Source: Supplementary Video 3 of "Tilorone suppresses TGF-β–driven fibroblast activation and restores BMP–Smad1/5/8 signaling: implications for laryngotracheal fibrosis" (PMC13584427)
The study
The authors examine tissue from patients with laryngotracheal fibrosis and use cultured MRC-5 human fetal lung fibroblasts to test how the growth factor TGF-β and the small molecule tilorone affect signalling, migration and matrix production.

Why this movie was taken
It is one of four films of random migration (control, tilorone, TGF-β, and both together); this one is TGF-β alone (5 ng/mL, in medium with 2% serum; treatment began about 72 h before imaging and continued during it). Only nuclei are visible, stained with Hoechst 33342 and shown in greyscale in a single panel. Nuclei were tracked manually; the coloured squares and dotted lines appear to be tracking marks and paths, though the caption does not explain them. Wide-field imaging, 20× objective, one image every 20 min for 18 h at 37 °C, played at 3 frames per second. Printed labels give time ranges in hours, from 1–3 h to 16–18 h. No scale bar is visible in the frames seen.

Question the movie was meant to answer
How do individual fibroblasts move over 18 h in the presence of TGF-β, how far and how fast?

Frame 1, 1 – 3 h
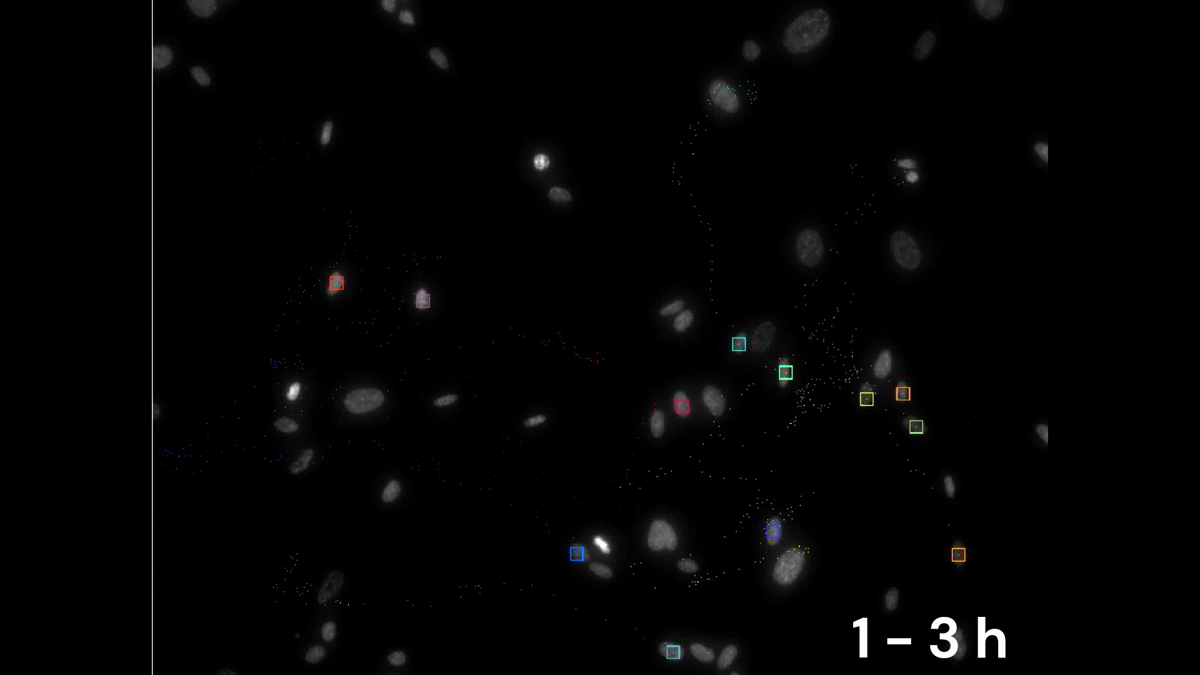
These are MRC-5 lung fibroblasts crawling on a flat culture surface, with only their Hoechst-stained DNA visible. A fibroblast moves by pushing out actin-rich protrusions, gripping the matrix through integrin adhesions and pulling its rear forward with myosin. The nucleus is mechanically coupled to this cytoskeleton, so its path is a proxy for the cell's.

In other work, TGF-β acts through its receptors and SMAD2/3 to drive matrix genes, contractile actin and large adhesions, pushing fibroblasts toward a myofibroblast state. That can either power movement or anchor cells. After about 72 h of TGF-β, any such programme should already be established, so the film probes its consequences for motility rather than its onset.

The nuclei are sparse and mostly separate, leaving room to roam, and their long axes share no common direction, as expected without an imposed gradient. Most are smooth ovals, but a few are several times larger and paler, probably flattened in well-spread cells or carrying extra DNA. A few small, intensely bright ones have compact chromatin, either mitotic or dying; one frame cannot distinguish these. The dotted paths already reach far from any nucleus, so they probably plot whole-run tracks and are not yet evidence of movement.

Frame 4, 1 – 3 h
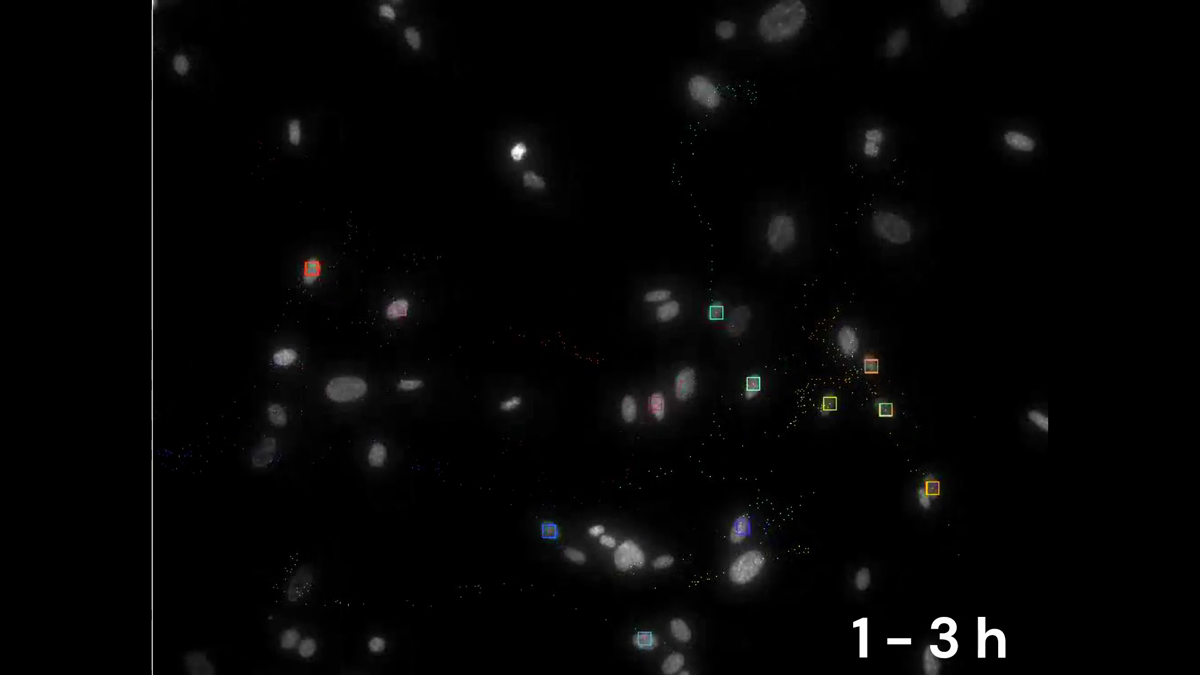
At least one fibroblast is completing mitosis, so prolonged TGF-β in 2% serum has not stopped every cell from cycling. About 40 min ago its chromatin formed a dense bar, consistent with a metaphase plate seen edge-on. Within one 20-min interval the bar gave way to two bodies, which are now further apart and dimmer, as expected when spindle microtubules separate sister chromatids and the daughters' chromatin begins to decondense. A second cell probably divided just before the film: at upper right, two small bright bodies already lay side by side in the first image and now enlarge as a pair, like sister nuclei re-forming after telophase. The bright nucleus in the upper part of the field stays compact and unsplit, so its fate is still open.

Nearly all nuclei shift together by a similar amount, about one nuclear length in 40 min. Unconnected cells would not do this by crawling, so it is probably stage drift and would bias uncorrected speeds. Against it, individual motility is uneven: one tracked cell on the right travels far enough to meet an untracked neighbour moving the opposite way, while several large pale nuclei barely move independently, perhaps because their cells are well spread and firmly adherent.

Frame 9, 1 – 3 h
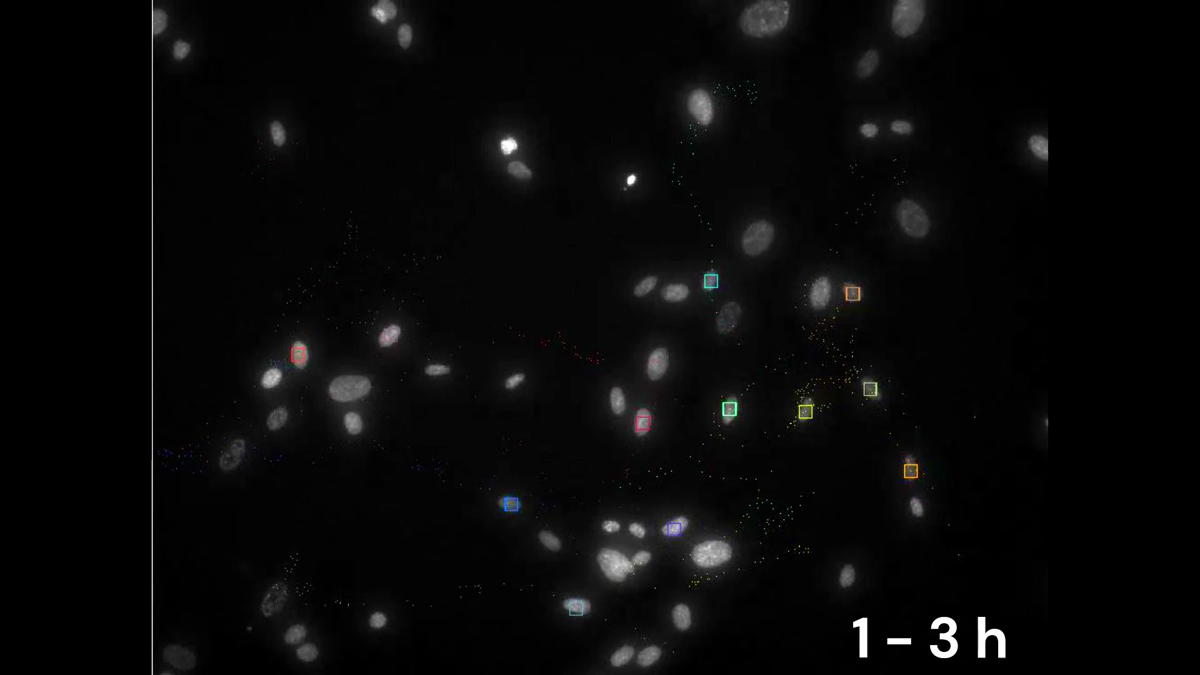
Individual fibroblasts are crawling independently. In an hour one tracked cell on the left covers about three of its own nuclear lengths, speeding up after the first interval, while a tracked cell on the right moves the other way and slows. Such surges probably reflect protrusion, adhesion turnover and rear release falling in and out of step. Another tracked nucleus swings its long axis toward its direction of travel, as when actomyosin pulls the nucleus along a newly polarised cell. The large nucleus on the left hardly moves. The shared shift noted earlier has fallen to about a third of a nuclear length over the hour, so stage drift explains little here. The two cells that met on the right are now parting.

Two close pairs of small nuclei also separate, both pairs of probable sisters respreading and moving off after division. The compact upper nucleus becomes lobed and slightly larger but stays in one intensely bright piece. A single enlarging body is not the break-up expected of apoptosis, and it is not a normal anaphase, so arrested or abnormal mitosis is as likely as early death. Another tiny bright body appears where no nucleus lay before, probably a loose dead cell.

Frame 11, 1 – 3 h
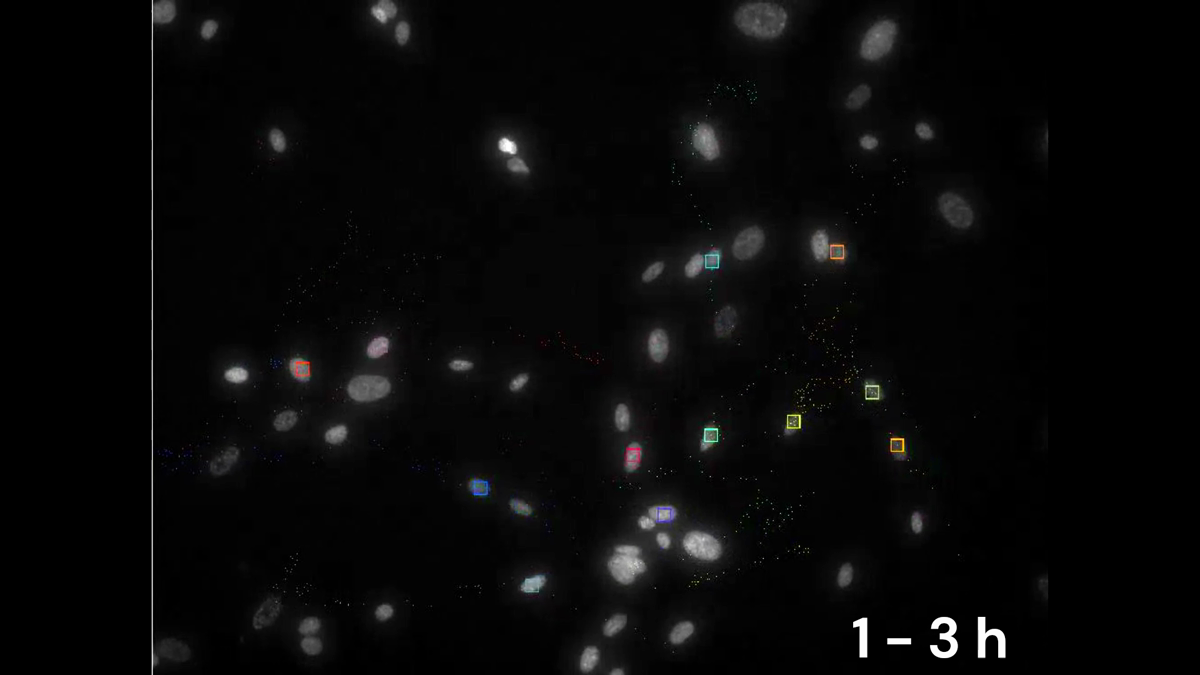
The fibroblasts keep crawling in different directions, many by one to two nuclear lengths in 40 min, while the compact upper nucleus and others barely shift. That rules out stage drift as the cause and suggests cells differ in how quickly they remodel adhesions. Large nuclei do not reliably mark anchored cells: two large pale ones toward the upper right each travel nearly a nuclear length, so my earlier link between size and firm adhesion was too broad.

Nuclei also travel alongside one another, such as a tracked cell and its untracked neighbour in the right half. Their cells may be in contact, but parallel paths alone cannot show it. A small nucleus slides over a larger one near the bottom, probably because the cells overlap. The small pair at upper right keeps separating, as respread sisters might.

The compact upper nucleus stays bright and in one piece, with no anaphase-like separation and no break-up into fragments, so neither division nor death is shown. The tiny bright body vanishes from its site; a similar one appears far to the right, then is gone, consistent with floating dead material.

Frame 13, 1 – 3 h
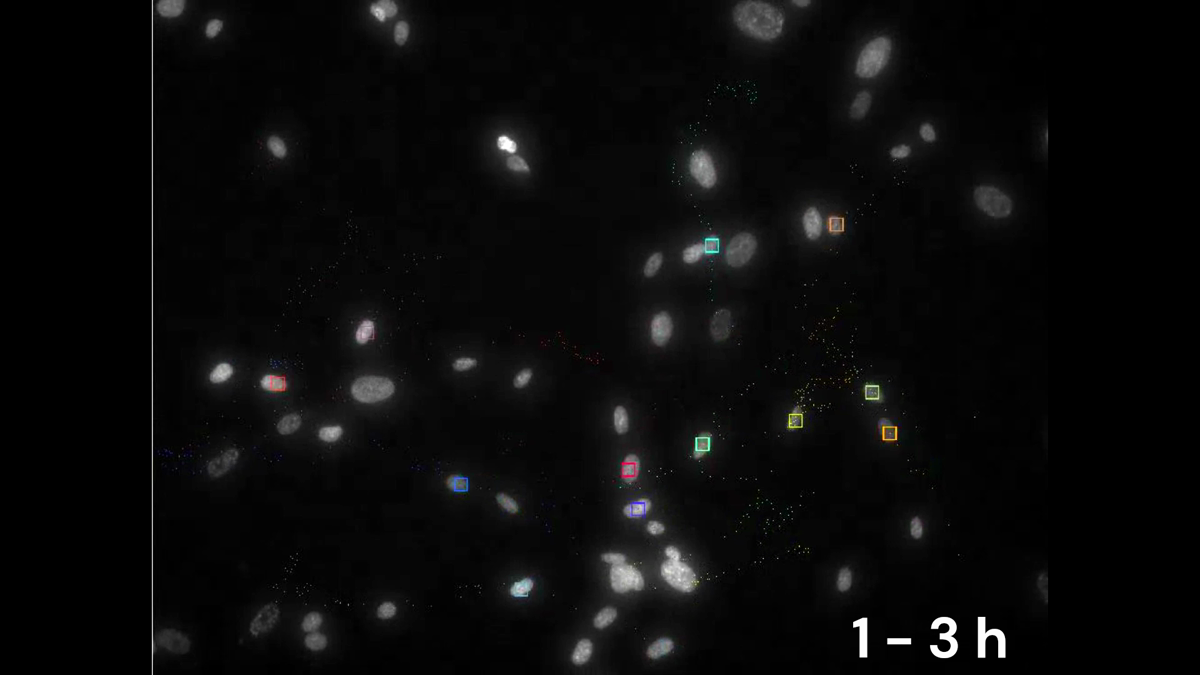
The fibroblasts keep migrating individually, and crowding does not visibly stop them. Near the bottom, a tracked nucleus moves past a small neighbour heading the opposite way, while a large nucleus travels nearly its own length until it abuts another small one. Their cell bodies probably touch or overlap, but with only DNA visible, contact inhibition cannot be judged.

Size again fails to predict anchoring: the large pale nucleus at far right moves about one nuclear length and another in the upper centre somewhat less, yet the large one on the left barely shifts. A tracked nucleus on the left turns lengthwise along its path, consistent with cytoskeletal pulling in a polarised cell. The side-by-side pair at right still travels together, though its gap widens slightly.

The small pair at upper right now closes up as one nucleus approaches the other, so their earlier separation was not a sustained dispersal of sisters. The compact upper nucleus remains bright and unsplit but is now about a quarter larger than at the start, more like chromatin slowly loosening than a cell shrinking in death.

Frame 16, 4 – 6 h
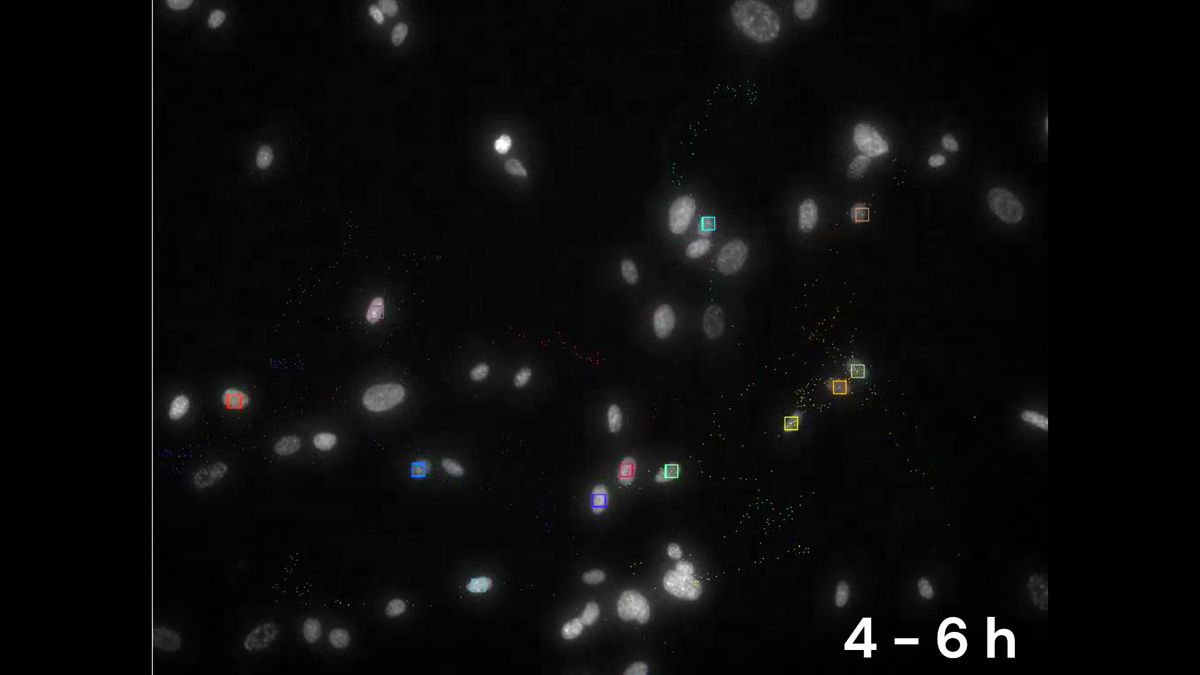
The fibroblasts keep crawling in different directions, and their speed still varies sharply. A tracked cell on the right covers more than two nuclear lengths, passing close to a tracked neighbour, while another nearby barely shifts. An untracked cell below them surges late in the interval, as if its rear had suddenly let go. One image is repeated, so these distances took about 40 min, not an hour.

Nuclear size again fails to predict anchoring. A large nucleus at upper right travels about two of its own lengths until it overlaps a smaller one moving the same way. Such cells may be in contact or following a shared matrix track, but DNA alone cannot show which.

One tracked nucleus near the centre turns broadside to its path, so my earlier link between nuclear axis and travel direction does not hold for every cell; cytoskeletal forces can also rotate nuclei. The compact upper nucleus rounds into a single bright body without dividing or breaking up, so its fate remains open.

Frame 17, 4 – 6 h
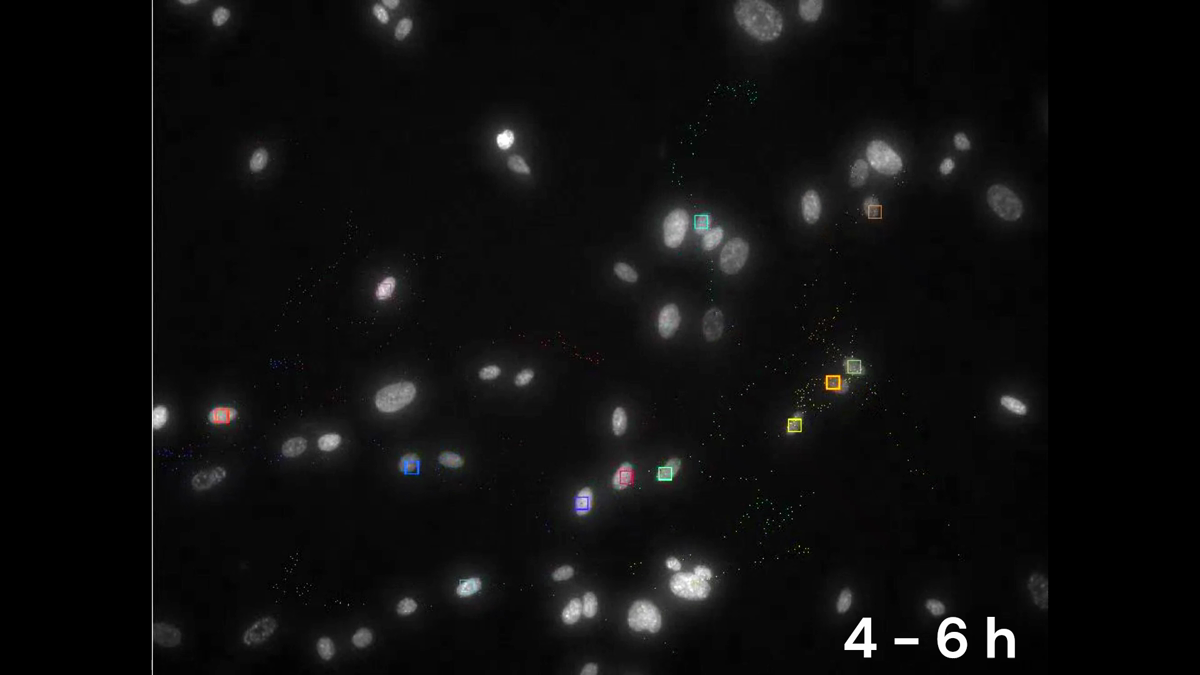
The fibroblasts go on crawling individually, mostly by up to about one nuclear length, and contacts between them look temporary. At upper right, the large nucleus slides past the smaller one it had overlapped, opening a clear gap. Their shared direction was therefore short-lived, so their cells probably crossed or touched without forming a lasting attachment. Near the bottom, two nuclei instead come to lie side by side while a neighbouring small nucleus travels more than its own length away. Such different outcomes fit cells that each set their own polarity and adhesion turnover, though DNA alone cannot show contact.

The tracked cell nearest the centre-bottom cluster draws away from its slower tracked neighbour. The large nucleus on the left shifts only about a quarter of its length, so it is slow rather than fixed. The small pair at upper right moves apart again, suggesting back-and-forth wandering.

The compact upper nucleus still does not divide; its long persistence makes normal mitosis increasingly unlikely.

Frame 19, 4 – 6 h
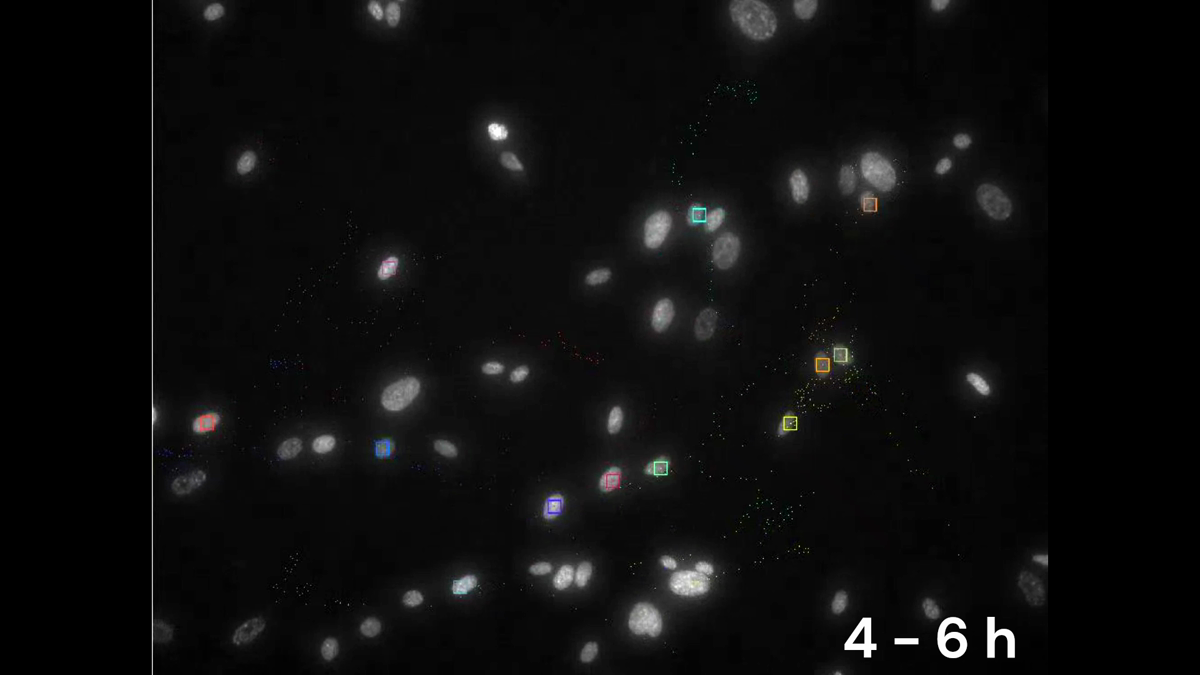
Some of the fibroblasts now move as close pairs, although the population as a whole still has no shared direction. Near the bottom, the two nuclei that came to lie side by side travel slightly more than a nuclear length in parallel, closing on a smaller neighbour. The two adjacent tracked cells on the right also shift together. Transient cell contact or shared matrix could coordinate such steps, but chance remains possible.

The nearby large nucleus and its small companions barely move, so the bottom pair's step is not field drift. Many other nuclei share a slight leftward bias, which may include some stage movement.

A tracked cell on the left and an untracked one at far right each surge more than a nuclear length, the latter along its long axis, as in a polarised cell being pulled forward. In the upper-centre group, the large nucleus draws away from its tracked neighbour while a smaller one moves alongside it. Most of this change falls in a single image step, because one image is again repeated.

The compact upper nucleus is lobed again, still without dividing.

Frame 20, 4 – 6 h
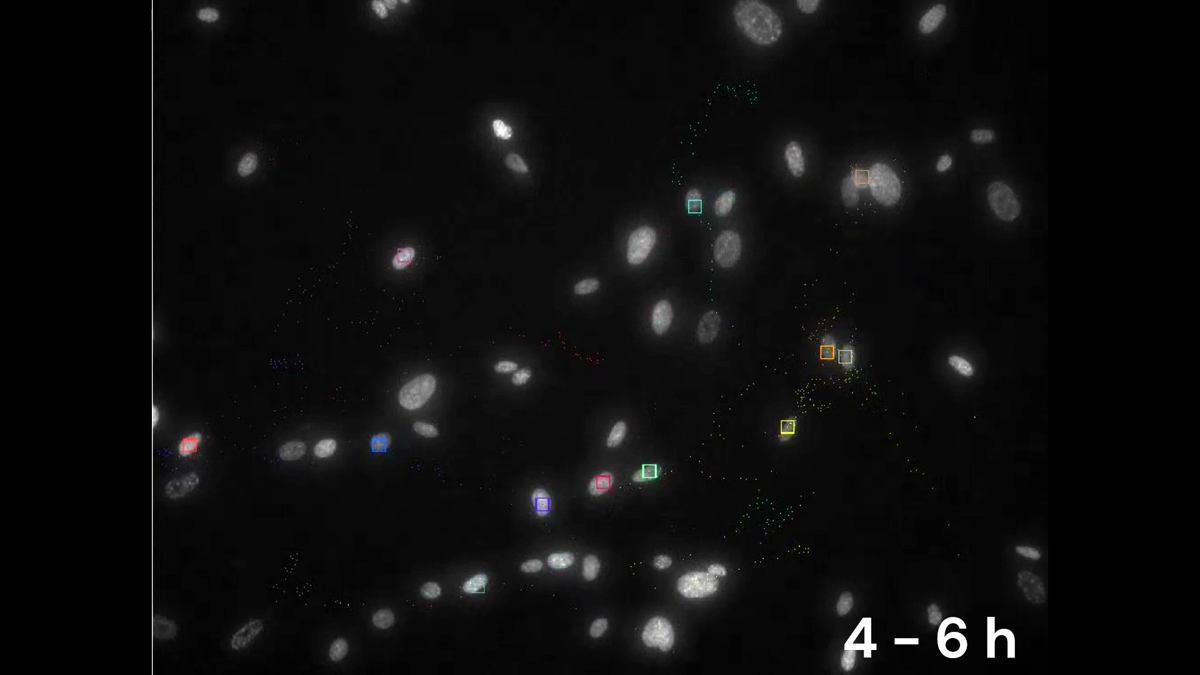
The fibroblasts' close associations are already loosening, so the parallel pairs seen last time look transient. In the bottom trio, the two side-by-side nuclei separate: one turns nearly a quarter-turn as it shifts, while its partner edges the other way. If their cells were touching, any adhesion was too weak to keep them together. Rotation with little travel suggests a change in the balance of cytoskeletal forces around the nucleus, perhaps as the cell repolarises.

Elsewhere, cells converge. At upper right, the tracked nucleus travels about its own length to abut or overlap the large one. On the left, the slow large nucleus shifts less than half its length as a smaller neighbour closes in. Meanwhile, the two small nuclei at far upper right part again.

Several lower-left nuclei move right while the three tracked cells near the centre-bottom edge left, so the earlier leftward bias has not persisted and stage drift explains little of this.

The compact upper nucleus stays bright and two-lobed, with no separation.

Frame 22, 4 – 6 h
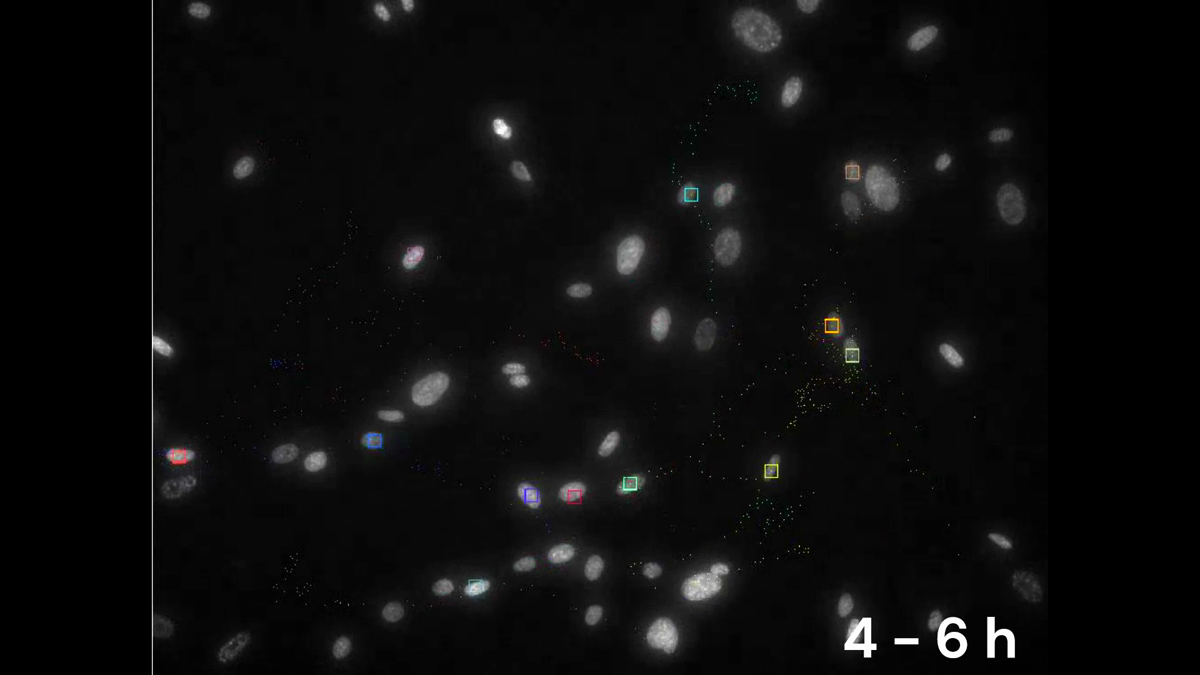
The fibroblasts continue to move in bursts, and neighbours still behave independently. All the visible change falls in one image step, probably about 20 min because one image is again repeated. In that step an untracked nucleus in the upper right appears to travel over one and a half of its lengths, roughly along its long axis, as if a polarised cell had released its rear. The lowest tracked cell of the right-hand group makes a similar surge the opposite way, while the two adjacent tracked cells above it separate, mostly because one moves up. Their earlier shared step was therefore not lasting coupling.

On the left, the small nucleus that had closed on the large one slips past as the large one shifts the other way, so proximity did not stop either. Among the three tracked cells near centre-bottom, the middle one catches its slower neighbour.

A close pair of small nuclei left of centre pivots but stays together, consistent with sisters or one binucleate cell. The compact upper nucleus is unchanged.

